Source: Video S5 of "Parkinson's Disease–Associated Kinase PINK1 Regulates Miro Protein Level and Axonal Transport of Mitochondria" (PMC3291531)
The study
The authors ask whether PINK1, a kinase linked to familial Parkinson's disease, interacts with the machinery that transports mitochondria. That machinery includes Miro, a GTPase of the mitochondrial outer membrane that helps link mitochondria to kinesin motors and microtubules. They film mitochondria in motor neuron axons of living, anaesthetised third-instar Drosophila larvae with altered gene levels.

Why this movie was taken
It is the Miro overexpression (Miro-OE) example, one of a set that includes wild type. Motor neurons express mitochondrially targeted GFP (mitoGFP, green) under OK6-Gal4. Single panel: a segmental nerve lies horizontally, near the ventral ganglion, which is towards the right. Movement to the left is anterograde, to the right retrograde. Before filming, a central stretch about 61.5 µm long was photobleached so that labelled mitochondria entering from either side can be followed. Confocal time-lapse, 2 s per frame, 300 s in total, field about 98 µm wide; scale bar 10 µm.

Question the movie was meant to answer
When Miro is overexpressed, how do axonal mitochondria move in each direction, and what is their shape?

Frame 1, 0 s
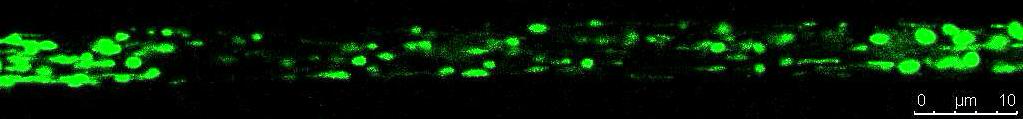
Motor neuron axons run side by side in this segmental nerve, with their cell bodies in the ventral ganglion and their synapses out in the body-wall muscles. Mitochondria travel between the two along microtubules whose plus ends point outward. From other work, kinesin-1 carries them outward and dynein carries them back, while Miro, together with the adaptor Milton, couples them to the motors. PINK1 is thought to act on this link by promoting Miro removal, so excess Miro tests what happens when coupling is strengthened. It could speed, prolong or disturb runs, shift the balance of directions, or reshape the organelles: in earlier work, Miro overexpression lengthened mitochondria in these neurons and made their transport less effective (PMC4211407).

A single frame cannot show transport, but it sets the starting point. MitoGFP marks crowded mitochondria in both unbleached flanks, whereas the bleached stretch holds sparser, mostly smaller and dimmer ones. Those already there may have entered before filming began or kept some fluorescence, so only later displacement will tell. Many mitochondria in the flanks are plump, and several on the ganglion side are nearly round and about 2 µm across. Round bodies of similar size also lie in the study's wild-type nerve, so they are no sign of excess Miro by themselves. Saturated signal also exaggerates their size and merges neighbours, including those in adjacent axons.

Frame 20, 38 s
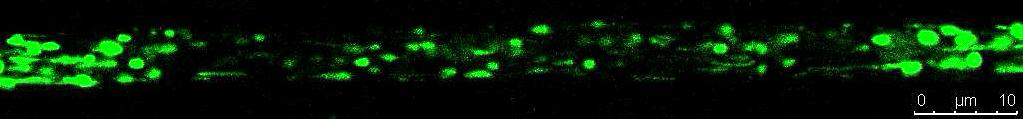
Motors are now carrying labelled mitochondria into the bleached stretch from both ends, but only a few. On the ganglion side, a slender mitochondrion about 4 µm long runs anterograde for 8 to 9 µm, averaging about 0.2 µm/s, presumably pulled by kinesin-1. A shorter, fainter one leaves the edge of that flank by 4 s and also travels about 7 µm outward by 32 s, on a separate path past the same stationary neighbour. From the distal flank, another slender mitochondrion emerges by 12 s, nearly stalls until 20 s, then resumes its retrograde run, probably on dynein. Excess Miro therefore does not abolish travel in either direction.

At the ganglion-side edge, a faint strand extends several micrometres outward from beside a large round mitochondrion. It could be a tubule drawn out of that organelle, or a separate thin mitochondrion overlapping it.

The plump mitochondria in both flanks hold their places and shapes apart from a slight shared drift. Most of those in the bleached stretch also stay put, so they are more likely incompletely bleached residents than new arrivals. Large size may hinder movement, or these organelles may be anchored or simply paused.

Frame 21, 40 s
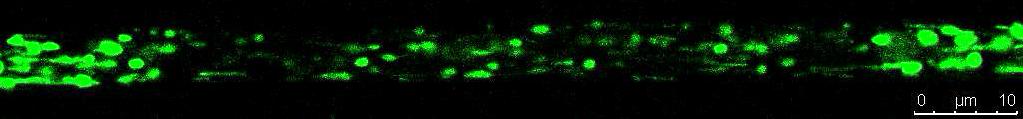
The motors are acting on each mitochondrion separately: one keeps moving while another waits. Among residents in the ganglion-side half, the slender anterograde mitochondrion continues to withdraw its trailing end outward, by a few tenths of a micrometre in these 2 s, which fits its earlier 0.2 µm/s under kinesin. Inside the distal edge, its retrograde counterpart gains only about 0.1 µm. Dynein has probably let go or stalled there, since it was moving just before. The plump organelles in both flanks and most of those in the bleached stretch keep their places, so the mobile fraction at any instant is small.

At the distal edge of the bleached stretch, a small mitochondrion's ganglion-facing end seems to reach a few tenths of a micrometre farther toward a rounder neighbour while its other end barely moves. Dynein could be pulling that end, or a thin mitochondrion may be passing beside it. The step is close to frame-to-frame flicker, and the faint signal between the two is too weak to show contact or fusion.

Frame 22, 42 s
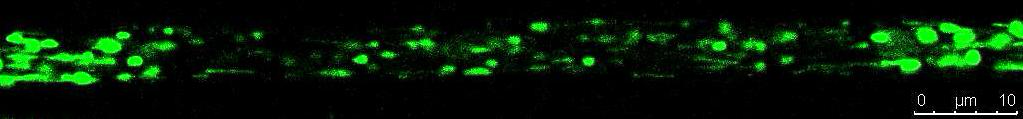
Dynein has probably re-engaged the slender mitochondrion inside the distal edge, which moves about 0.6 µm retrograde in 2 s, near 0.3 µm/s. Both its ends advance, and its trailing end now clears a short stationary neighbour that lay alongside it, so the whole organelle is being carried past. In the ganglion-side half, the slender anterograde mitochondrion slips about 0.4 µm farther outward among residents that don't move. Two opposite runs are therefore in progress at once.

The plump mitochondria keep their shapes and shift together by about 0.25 µm, mainly across the nerve. Organelles of different sizes moving sideways by the same amount points to slight movement of the nerve or larva rather than motor pulling, and nothing here suggests fusion, division or release from whatever holds them.

The small mitochondrion at the distal edge, whose ganglion-facing end seemed to reach toward its neighbour at 40 s, is compact again. That weakens my earlier suggestion of a dynein pull: the extension was more likely flicker or faint overlapping signal, though a brief tug followed by recoil is possible.

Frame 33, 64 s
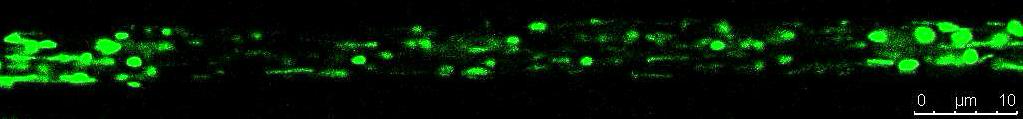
Motors are pulling thin mitochondria past plump ones that stay put. The slender mitochondrion inside the distal edge continues its retrograde run, covering about 6 µm: roughly 0.4 µm/s until 52 s, almost stalled until 60 s, then moving again. Dynein probably drives it, with the stall reflecting brief motor detachment, opposing kinesin or an obstacle. The slender mitochondrion that came from the ganglion side dims as it threads between residents, then stands clear of them by 56 s with its 4 µm length unchanged. It gains between 4 and 5 µm anterograde over the interval, about 3 µm of it after 56 s, so kinesin has carried it steadily since the start.

In the distal flank, a small mitochondrion appears by 56 s beyond a plump one's ganglion-facing tip, then slips retrograde beneath a stationary neighbour by over 1 µm. It may have been hidden by the plump organelle, come into focus or divided from it.

On the ganglion side, the stub beside a large round mitochondrion shifts about 1 µm outward and a gap opens by 56 s. Fission, or an overlapping mitochondrion sliding free, would both fit; the round body itself barely moves.

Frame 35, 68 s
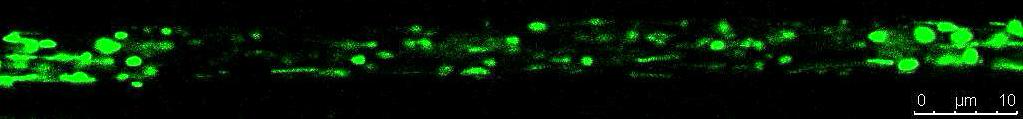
Kinesin and dynein are probably moving the thin mitochondria in short, interrupted steps while the swollen ones stay held. The thin mitochondrion in the ganglion-side half pauses until 66 s, then jumps about 1 µm anterograde by 68 s, near 0.5 µm/s. A similar thin mitochondrion beside it stays put, so release from a pause is specific to each organelle. Inside the distal edge, the slender mitochondrion gains only about 0.5 µm retrograde in 4 s, well below its earlier 0.4 µm/s. It now lies close behind a stationary neighbour, which may be an obstacle, though weak dynein engagement or opposing kinesin would look the same.

In the distal flank, the waist between two lobes of a plump mitochondrion narrows, and a fine dark line crosses it by 68 s. The lobes have not moved apart, so this could be early fission, or two touching mitochondria resolved more clearly by a slight focus change. Separation in later frames would favour division, but would not prove it.

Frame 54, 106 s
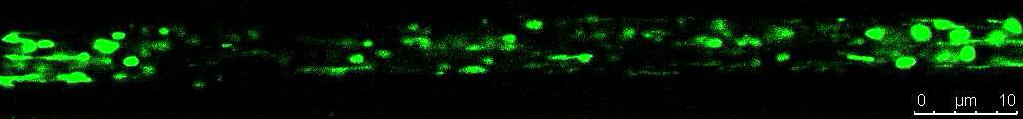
Dynein is probably driving the fastest run so far. A small mitochondrion at the distal edge comes out from beside a plump one at about 86 s and shoots some 5 µm retrograde by 90 s, near 1.5 µm/s in its last step, then halts. High Miro therefore doesn't confine motors to slow travel, and a fast run can end abruptly.

The slender, 4 µm mitochondrion in the ganglion-side half continues anterograde, adding about 8 µm in 38 s. It almost stalls from 80 to 88 s, then resumes at about 0.3 µm/s. It bends slightly and slides over a round mitochondrion that doesn't move, so it may use another microtubule or a neighbouring axon.

Other retrograde traffic is steadier. A tiny mitochondrion leaving the distal flank covers nearly 6 µm by 94 s, then almost stops, and two fainter ones farther in each travel about 6 µm. The slender mitochondrion inside the distal edge advances about 4 µm by 94 s and slides alongside its stationary neighbour, which weakens my earlier obstacle idea.

The stub beside the large round mitochondrion moves about 2 µm farther anterograde, so it now behaves as an independent organelle, whether born by fission or merely overlapping. The plump distal-flank lobes show no clear separation, so fission there gains no support.

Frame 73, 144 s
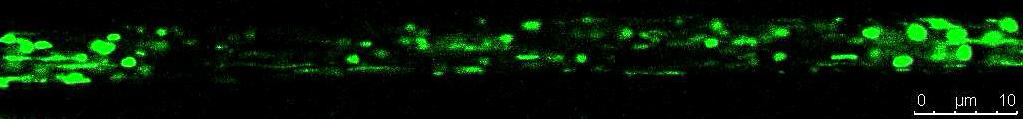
Kinesin is probably driving brisk anterograde traffic through the ganglion-side half. A faint mitochondrion about 2 µm long slips out from behind a large round one at about 116 s and covers nearly 20 µm by 144 s, averaging 0.7 µm/s with steps above 1 µm/s. Three others also advance: two short ones by 5 to 6 µm each, and a faint one by about 8 µm after pausing against a round resident. Runs this fast beside slow ones suggest that motor engagement varies from organelle to organelle.

The slender mitochondrion is slower, gaining about 3 µm. It slides off the round neighbour and then off a dim one that was already there before it came, so this parting fits passing better than fission. It emerges under 3 µm long, having been about 4 µm, so it has probably contracted, unless it left a piece behind.

Retrograde movement persists: the tiny mitochondrion near the distal edge waits until about 130 s, then travels about 3 µm, and a faint one in the ganglion-side half covers nearly 7 µm from 118 to 134 s. Very thin strands in the distal half extend to roughly 10 µm, by stretching or by end-to-end overlap. The former stub gains just over 1 µm, mostly by 132 s. The plump mitochondria keep their shapes and positions.

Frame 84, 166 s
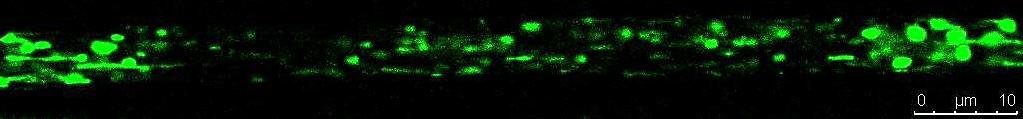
One mitochondrion now switches direction. The fast anterograde one in the ganglion-side half halts at about 146 s where it overlaps a stationary thin mitochondrion, then from 156 s runs back about 4 µm retrograde, near 0.4 µm/s. It leaves the stationary one unchanged, so this is reversal, not fission. Control has probably passed from kinesin to dynein; in reconstituted complexes, dynein-driven adaptors exclude kinesin, which avoids a tug-of-war (PMC10011603).

Opposing traffic also meets at the distal edge. A faint thread about 9 µm long sweeps anterograde at roughly 0.8 µm/s until about 154 s and reaches a fixed round mitochondrion, while a bright thread about 7 µm long slides retrograde beneath the same body, its leading end gaining about 3 µm. The two probably pass each other.

Kinesin-type progress continues elsewhere: a short mitochondrion in the distal half gains about 5 µm and a faint one in the ganglion-side half about 7 µm in 16 s, though the slender mid-stretch mitochondrion gains under 1 µm. The tiny mitochondrion beyond the distal edge is almost still until 156 s, then moves nearly 2 µm retrograde in 6 s.

The 10 µm strand nearby resolves by 152 s into separate mitochondria, one continuing retrograde, which favours end-to-end overlap over stretching.

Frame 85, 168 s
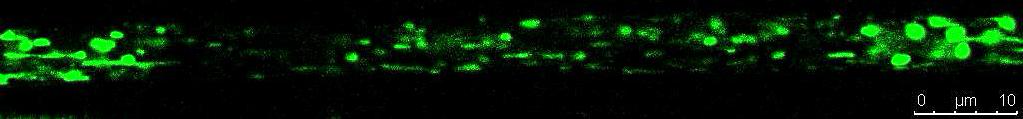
The reversing mitochondrion in the ganglion-side half has turned again: having run retrograde until 166 s, it moves about 1.5 µm anterograde in these 2 s, near 0.8 µm/s. Kinesin has probably retaken it from dynein, so the direction of a run isn't fixed for the organelle and can change within one frame interval.

In the distal flank, dynein is probably still drawing the bright thread toward the ganglion. Its trailing end, which faces the synapses, moves about 0.4 to 0.5 µm retrograde, while the round mitochondrion it runs beneath stays put along the axon. A trailing end that follows suggests the organelle is being moved as a whole rather than only stretched from the front. However, its leading end lies among the fainter thread and can't be located well enough to rule out shortening.

Mitochondria in both flanks and the bleached stretch also shift together, about 0.3 µm across the nerve. Motors run along axonal microtubules and wouldn't displace all of them sideways at once, so this is slight movement of the nerve or larva. The plump mitochondria keep their relative spacing and remain held.

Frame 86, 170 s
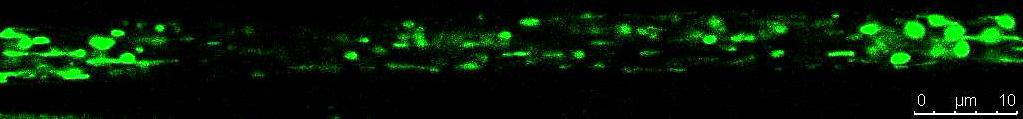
Kinesin is probably still carrying the mitochondrion that has just turned anterograde: it covers about 2 µm in these 2 s, close to 1 µm/s, on a straight path through the ganglion-side half. A run this fast straight after a reversal suggests that few opposing motors are holding it back.

The plump mitochondria beside the ganglion shift together by only about 0.1 to 0.2 µm, mainly across the nerve, and keep their shapes and spacing. A labelled structure at the field margin, probably part of a neighbouring nerve, also comes further into view, so slight tissue movement explains this better than motor pulling. The large organelles therefore still look held within their axons.

A diffuse patch among them looks a little broader, but it is probably an out-of-focus mitochondrion, and this is no evidence of swelling or fusion. The distal-flank thread remains beneath its fixed round neighbour. Its trailing end may have gained a few tenths of a micrometre retrograde, as continued dynein pulling would predict, but the edge has dimmed too much to tell slow travel from a pause.

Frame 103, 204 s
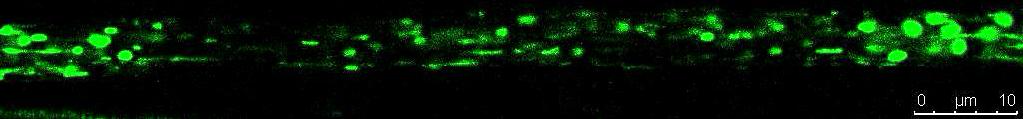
Motors carry small mitochondria in both directions while the plump ones stay held. The one that turned anterograde covers another 11 µm or so by 184 s at nearly 0.8 µm/s. Two slower kinesin-type runs continue: a short mitochondrion in the distal half covers 8 to 9 µm, and one in the ganglion-side half about 10 µm, bending around a round mitochondrion that doesn't move.

The rod of about 3 µm in mid-stretch draws out to nearly 5 µm at 200 s. By 202 s a gap separates the advancing rod from a piece under 1 µm long left at its trailing end. This may be fission under kinesin's pull. The rod is barely shorter afterwards, though, so it may instead have uncovered a small mitochondrion lying beneath it. In other larval axons, moving and stationary mitochondria do fuse and divide regularly (PMC4705540).

A tiny mitochondrion near the distal edge travels about 9 µm retrograde, creeping at about 0.2 µm/s until 188 s, then reaching 0.5 µm/s until 198 s, probably as dynein engages more steadily.

The distal-flank thread slips from beneath its round neighbour, its trailing end clearing it by about 198 s. Both ends move retrograde, so this is transport rather than simple stretching, and the round body left in place favours passing over fission.

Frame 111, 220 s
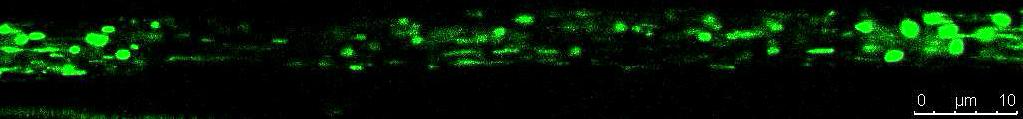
Kinesin is probably driving two mitochondria outward one behind the other. Faint, slightly curved mitochondria emerge from the ganglion-side flank at about 206 to 210 s; two are visible at 212 s, roughly 3 µm apart, and each runs about 10 µm anterograde at around 1 µm/s. The first stops by about 218 s, and the second comes to rest at the same place by 220 s. Following and halting together suggests a shared track, and perhaps a local obstacle or anchor, though separate axons can't be excluded. Excess Miro clearly doesn't impose a uniformly low speed on thin mitochondria.

Elsewhere, runs start and stop independently. The short mitochondrion in the distal half keeps about 0.3 µm/s until 212 s, then almost stalls. Mid-stretch, a continuous strand at 210 s resolves into two pieces by 214 s; the leading one moves on anterograde, widening the gap to nearly 2 µm, while the other barely shifts. Separate pieces were visible there at 204 s, so passing overlap fits better than fission. The distal-flank thread gains nearly 2 µm retrograde, mostly after 214 s, while the plump mitochondria remain held.

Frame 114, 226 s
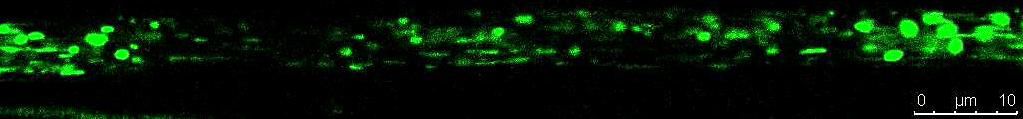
Kinesin has probably re-engaged two small mitochondria. In mid-stretch, a faint one emerges from among stationary neighbours and moves nearly 3 µm anterograde in these 6 s, near 0.5 µm/s. In the distal half, the short mitochondrion restarts after its near-stall and gains about 2.5 µm, reaching roughly 0.5 µm/s until 224 s, then slows. A bright short mitochondrion just outside the ganglion-side flank, probably the former stub, also gains about 0.6 µm anterograde, mostly by 222 s.

The two mitochondria that ran outward at about 1 µm/s stay where they stopped, so that speed was a brief burst. The distal-flank thread's trailing end also stays put, and its leading end is too faint to place. Pausing in one organelle while another runs again points to local control of motor engagement.

Among the plump ganglion-side mitochondria, a thin thread still spans two bodies, varying in brightness without lasting narrowing or a break. It could be a linking tubule or a slender mitochondrion lying between them. The bodies move only in small shared shifts and remain held.

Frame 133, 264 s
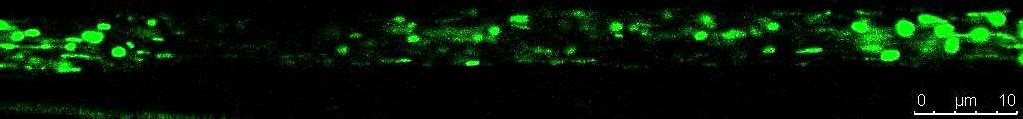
Dynein and kinesin are moving mitochondria past each other at similar speeds. The tiny mitochondrion at the edge of the nerve waits until about 230 s, then travels nearly 12 µm retrograde by 264 s, at about 0.45 µm/s to 244 s and then unevenly. At about 240 s it meets a faint mitochondrion that has come 11 µm anterograde in 14 s, near 0.8 µm/s. They overlap and separate, the retrograde one carrying on and the other stopping, so this is passing rather than fusion. It stays little more than 1 µm long, so the whole organelle is moving.

Other kinesin-type runs are also brisk. The short mitochondrion in the distal half covers about 13 µm by 256 s at 0.4 µm/s, overtakes a slower one at the distal edge at about 240 s, and enters the distal flank, so it has crossed out of the bleached stretch. Another runs about 8 µm from 236 to 252 s. The piece left behind mid-stretch at 202 s sets off at about 250 s and gains 6 to 7 µm, so it can engage motors as a separate organelle.

The former stub is paused, and the plump ganglion-side mitochondria share only a few tenths of a micrometre of drift without lasting shape change.

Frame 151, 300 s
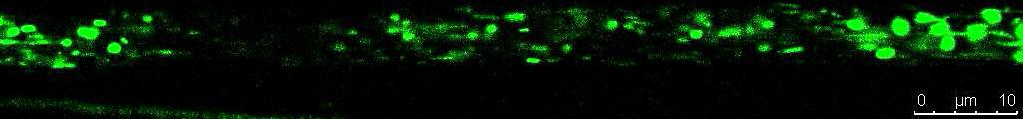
Dynein and kinesin are probably still working the same axon bundle in opposite directions. The tiny mitochondrion gains about 6 µm more retrograde, pausing at 272 to 278 s. It can be followed back to the distal flank at 64 s, so it has travelled about 40 µm in a series of runs and waits. A fainter one in the distal half moves about 9 µm retrograde from 268 to 288 s, near 0.4 µm/s. Mid-stretch, another small mitochondrion travels about 6 µm anterograde at a steadier 0.2 µm/s.

A second mitochondrion reverses. The one that shot inward at 86 to 90 s and later crept outward to the distal edge turns at 292 s and jumps more than 4 µm retrograde in 4 s, about 1 µm/s, before nearly stopping.

In the distal flank, a short rod slides about 2.5 µm anterograde past a round mitochondrion, mostly between 276 and 288 s. A thread beneath that same body leaves retrograde at about 0.4 µm/s, and by 294 s a small mitochondrion follows along nearly the same path, suggesting a shared track.

The plump mitochondria only drift together by about 0.4 µm, keeping their shapes. Over 300 s, high Miro thus coexists with intermittent two-way transport of small mitochondria and little movement of large ones.

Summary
Motor neuron axons move mitochondria along microtubules, probably with kinesin-1 outward and dynein back, and Miro couples the organelles to those motors. With Miro overexpressed, the population behaved as two groups throughout. Thin or small mitochondria ran in both directions in interrupted bursts. Many runs were 0.2–0.5 µm/s, but several reached 0.7–1.5 µm/s: anterograde at 116–144, 168–184, 206–220 and 226–240 s, retrograde at 86–90 and 292–296 s. Individual organelles went far by adding runs together. One left the distal flank at about 70 s and had travelled about 40 µm retrograde by 300 s, waiting up to 35 s between runs; a short one crossed from mid-stretch into the distal flank by 256 s. Two reversed direction (146–168 and 292–296 s).

Round, plump mitochondria, up to about 2 µm across, kept their shapes and relative spacing. They shared roughly 2 µm of slow drift over the whole movie; residents beside them shifted similarly, so this was tissue movement. Most apparent splits were overlapping organelles passing. The best candidate for fission is a rod that left a small piece behind at 200–202 s, though a hidden neighbour would look the same.

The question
Movement in both directions is clear. I could follow about 13 organelles running 5 µm or more anterograde and about 10 retrograde. Weighted by signal, movement leaned anterograde about 2.5 to 1; the wild-type movie also leans that way, about 3 to 1. So one movie of each shows no obvious reversal or loss of direction, and true flux needs more larvae.

Shape differs in the moving mitochondria, not the round ones. Wild type has plump round bodies of similar size. Moving mitochondria were longer with excess Miro: median about 1.5 against 1.1 µm, longest tenth above 2.7 against 1.8 µm, with some over 3 µm here and none detected in wild type. That agrees with earlier reports that Miro overexpression elongates mitochondria in these neurons (PMC4211407). Differences in bleaching contrast between the two movies, saturation and overlap limit the comparison.

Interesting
Motility separates by shape: thin mitochondria pass plump ones that stay put. Because wild type also holds plump stationary bodies, and moving mitochondria in other larval axons are smaller than stationary ones (PMC4705540), this is probably normal rather than caused by Miro. Large bodies may be anchored, too bulky to pull, or damaged. Test by relating size to motility across genotypes, and by altering fusion with Marf RNAi.

Mitochondria pause, restart and reverse independently (68, 156–168, 226, 292 s), suggesting motor control on each organelle. Local calcium acting on Miro is one possibility, but with purified mammalian proteins calcium didn't stop kinesin bound through Miro and its adaptor, whereas the anchor syntaphilin did stall motors (PMC10011603). The independence is well supported; the mechanism is a guess. Image calcium with mitochondria, and express Miro with mutated EF hands.

Successive mitochondria use one path and sometimes stop at one place: two ran in file and halted together (212–220 s), and threads passed in opposite directions beneath a fixed round body (150–170 s). They may share a track or a local barrier, but axons can't be distinguished, so confidence is low. Label single axons and microtubules, with photoactivatable mitoGFP to separate passing from fission.

